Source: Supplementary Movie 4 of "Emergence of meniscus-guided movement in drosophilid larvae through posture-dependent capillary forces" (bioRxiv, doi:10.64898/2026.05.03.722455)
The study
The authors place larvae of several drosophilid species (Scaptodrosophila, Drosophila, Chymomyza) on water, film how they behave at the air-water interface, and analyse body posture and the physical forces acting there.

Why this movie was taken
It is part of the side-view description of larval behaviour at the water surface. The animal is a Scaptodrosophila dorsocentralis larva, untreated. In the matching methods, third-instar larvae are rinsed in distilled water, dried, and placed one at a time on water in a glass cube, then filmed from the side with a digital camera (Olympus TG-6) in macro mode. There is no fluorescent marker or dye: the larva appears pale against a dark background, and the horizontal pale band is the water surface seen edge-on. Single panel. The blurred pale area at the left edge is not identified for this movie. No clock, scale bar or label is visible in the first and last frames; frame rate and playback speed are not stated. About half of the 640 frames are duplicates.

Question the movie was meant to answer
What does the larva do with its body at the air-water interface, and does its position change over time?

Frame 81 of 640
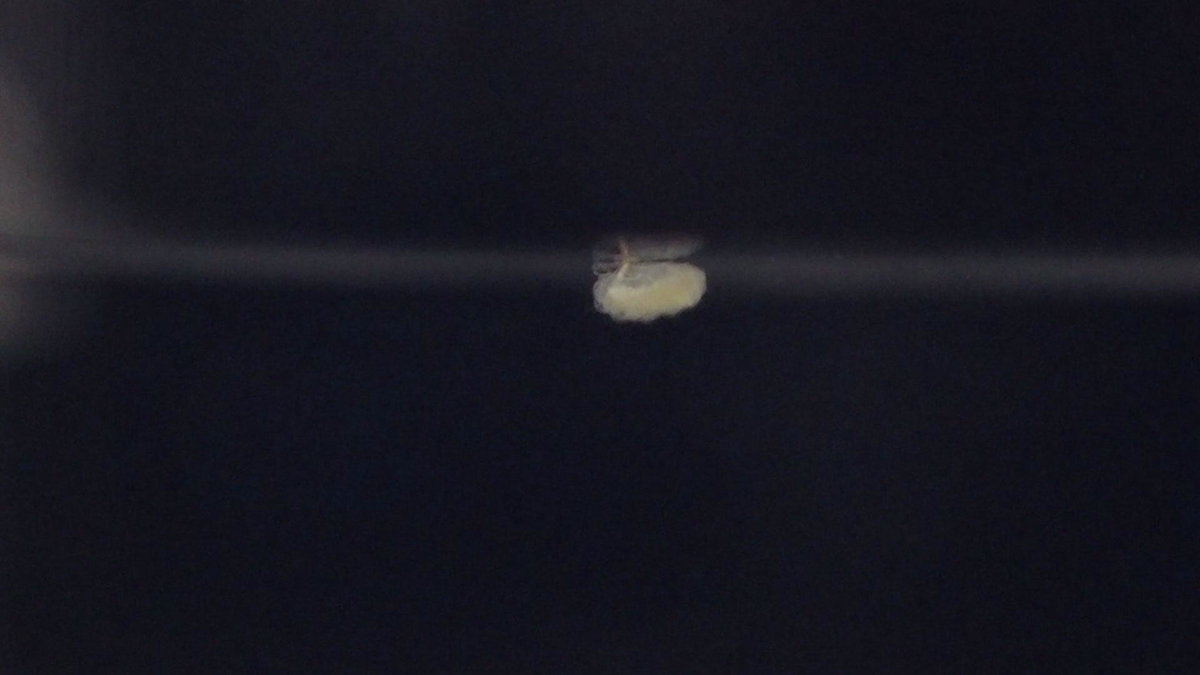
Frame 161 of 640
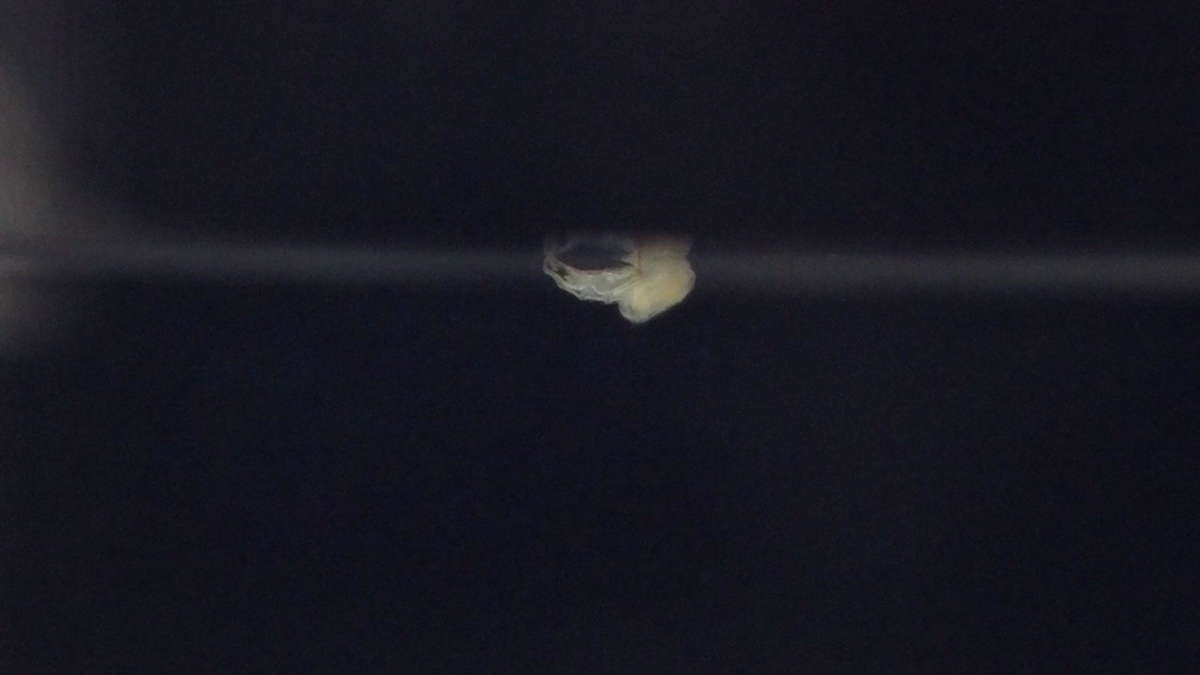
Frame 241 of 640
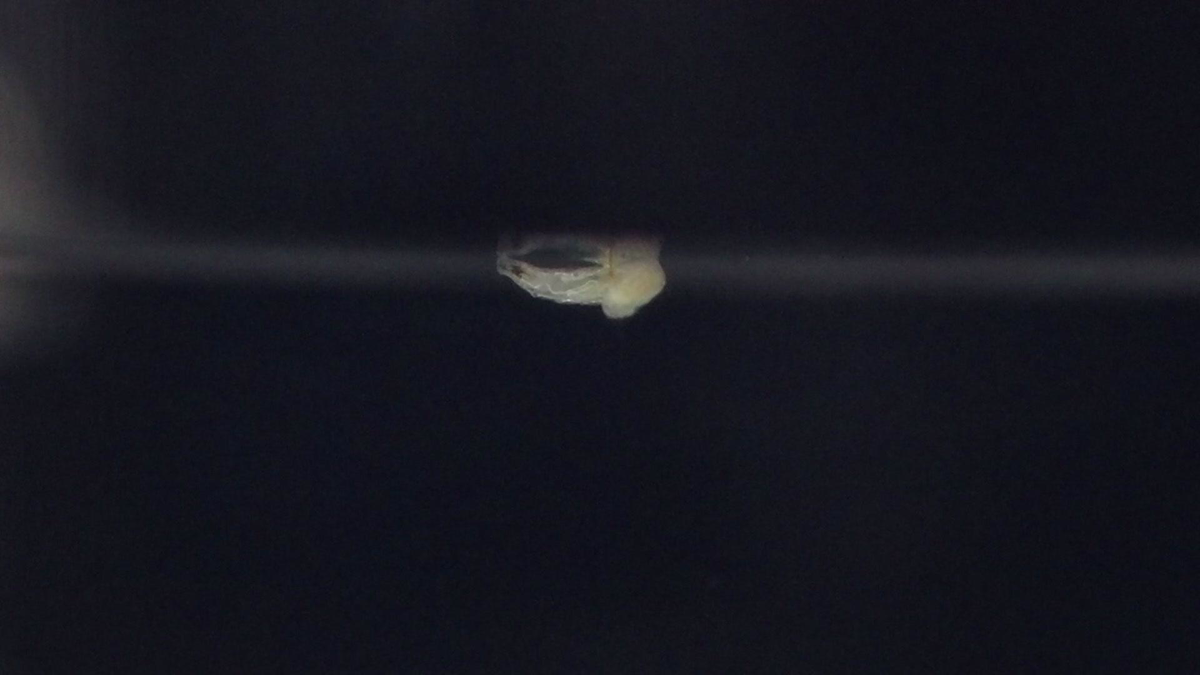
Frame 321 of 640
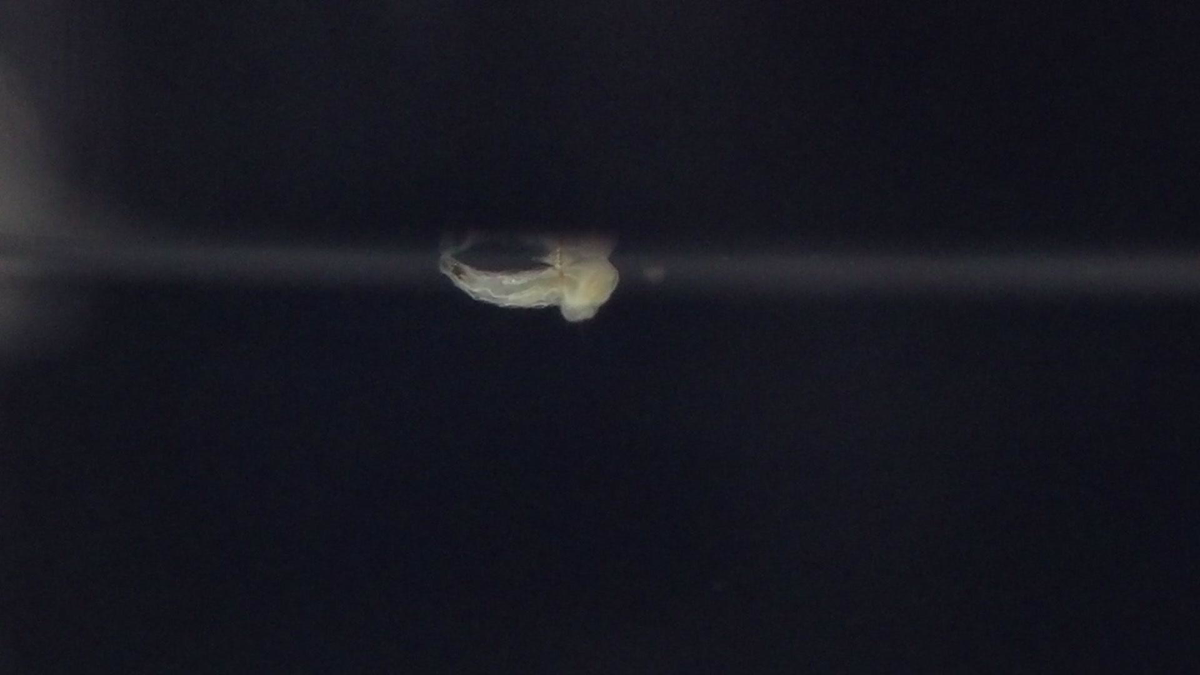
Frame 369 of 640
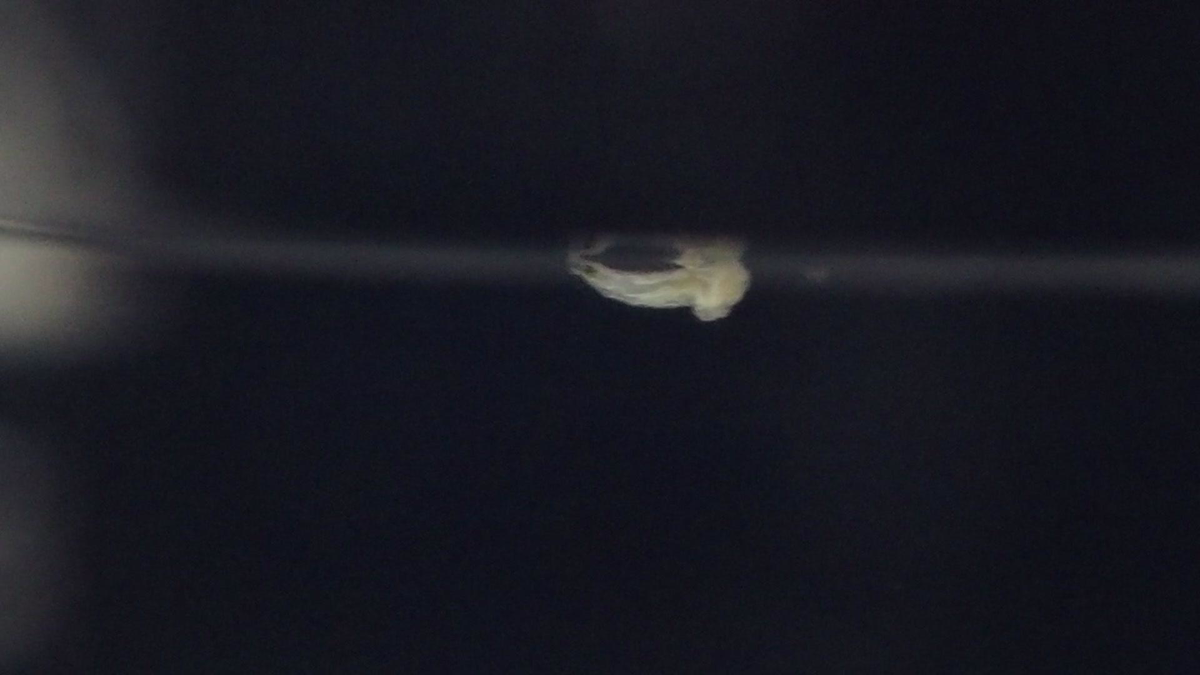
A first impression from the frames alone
A dorsal, upward-concave posture is adopted first, and sustained travel up the meniscus follows without strokes. Seen: the larva starts as a downward-ended arch, reverses into an upward-concave fold by about frame 81, and brings head and tail side to the interface. Only then does it travel steadily, accelerating until it is at the top of the meniscus, with no peristaltic wave or paddling visible. Between about frames 81 and 146 the rear is almost still, then it starts to drift smoothly, so the travel begins from near rest after the posture is set. Established: a floating body that raises the surface is attracted up a rising meniscus, and some leaf-beetle larvae climb this way with an arched body. Inference: this fly larva converts one held posture into passive transport to the water's edge. One animal cannot show that the bend causes the travel.

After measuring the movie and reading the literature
Folded fly larva glides to the water's edge
A fly larva hanging from the water surface swings its head down and back up, folds into an S-like shape, and then glides faster and faster up the curved water edge without visible strokes, which is the main result the source paper itself reports.

What this movie cannot show comes first. It has one larva and one glide, so it cannot show that the bend causes the travel; no straight larva or depressed meniscus is filmed. Whether the speck I use as a reference floats or sits on the glass could not be settled.

Within those limits the larva does most of what the first reader saw. It begins hanging by its tail tip, body arched, swings its head down (frames 37-55) and up again (65-77), and is folded beneath the surface by 81-93. The rear edge is then almost still, 5-9 px/s, and speeds up to 39 px/s by frame 331 and about 455 px/s near the wall. Between about frames 333 and 475 the camera pans. The gap between larva and speck widens at 44 px/s before the pan and 101 px/s near its end, joining the static-camera speeds on either side. The speck moved only about 6 px in the 4.3 s before the pan, which argues against water carrying the animal if it floats. The silhouette shows no stroke rhythm, though the same measure detects the early bending; small internal waves remain possible.

Three details went against the observation. The upward-concave lens is half body and half mirror image; the real shape has a raised head, a tail folded forward and a rear bent sideways. The tail was attached before the fold. And the posture was not finished before travel: the front part grew from 91 to 119 px while the larva glided and the rear part hardly changed, by extension or by turning.

The interpretation, passive transport by a surface-deforming posture, is supported mostly from outside this movie. In the paper six other species and anaesthetised larvae do not arrive, forces are fitted in 22 animals, and a tilted silicone mimic moves while a flat one stays. In the movies I opened, 2 of 2 S. dorsocentralis larvae reach an object, though neither shows the fold forming; 1 of 1 D. melanogaster does not; the mimics behave as stated, one each. Anaesthesia removes muscle activity as well as posture, so the mimic carries most of the causal weight.

The main claim is not new. The preprint describes the same sequence and gradual acceleration, cites this movie, prints its frames in Figure 2 and quantifies the transitions. The nearest other paper I opened describes Dixa, another fly larva living under the surface, which waves its front body instead. What is left is small: whether the larva extends or is turned toward the wall while gliding.

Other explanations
1. Water drift to the wall (0.03): the speck moves about 6 px in 4.3 s while the larva leaves it; void if the speck is on glass. 2. Active propulsion by small waves (0.03): no reversals or stroke rhythm and the mimic moves; not excluded below silhouette resolution. 3. Marangoni push by a secreted surfactant (0.02): a nearly still speck just behind the larva argues against, with the same condition. 4. Camera pan: rejected for the travel itself, which is present in both static-camera periods. 5. Posture change shifting the centroid: real for frames 111-147 (centroid 15.8 px/s, rear edge 4.6), but later both ends move. 6. Any floating larva is attracted whatever its posture (0.02): against, six other species and anaesthetised larvae have no arrivals in Figure 1d.

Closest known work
Nearest opened: the source preprint 10.64898/2026.05.03.722455 (no PMC id): the same finding in the same movie; nothing of the main claim is left as new. PMC8192529 (opened at passages): Dixa longistyla fly larvae hang under the surface by a hydrophobic-hydrophilic crown; same setting, but they propel themselves by left-right waving of the front body, not by held posture. PMC8004620 (abstract only): walls attract or repel floating objects according to wettability; same physics, no animal. Hu and Bush 2005 (not found in PMC, not opened; known through the preprint): meniscus climbing in leaf beetles and water treaders; same physics, other insects.

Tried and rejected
Raw tracking through the pan (runs backwards). Correcting with the blurred wall: it shifted 119 px by frame 381 against 230 for the speck, so the two are at different depths or the speck moves; wall-corrected travel during the pan discarded. Deciding whether the speck floats by comparing it with fainter specks: no usable tracks. Centroid motion in frames 81-147 (contaminated by extension). Stroke rhythm in width and height: none that stands out. Capillary-length fit: confounded by changing posture. Uniform turning as the only cause of the lengthening: not decided, because the sideways bend gives front and rear different directions. A sixth movie (limit).

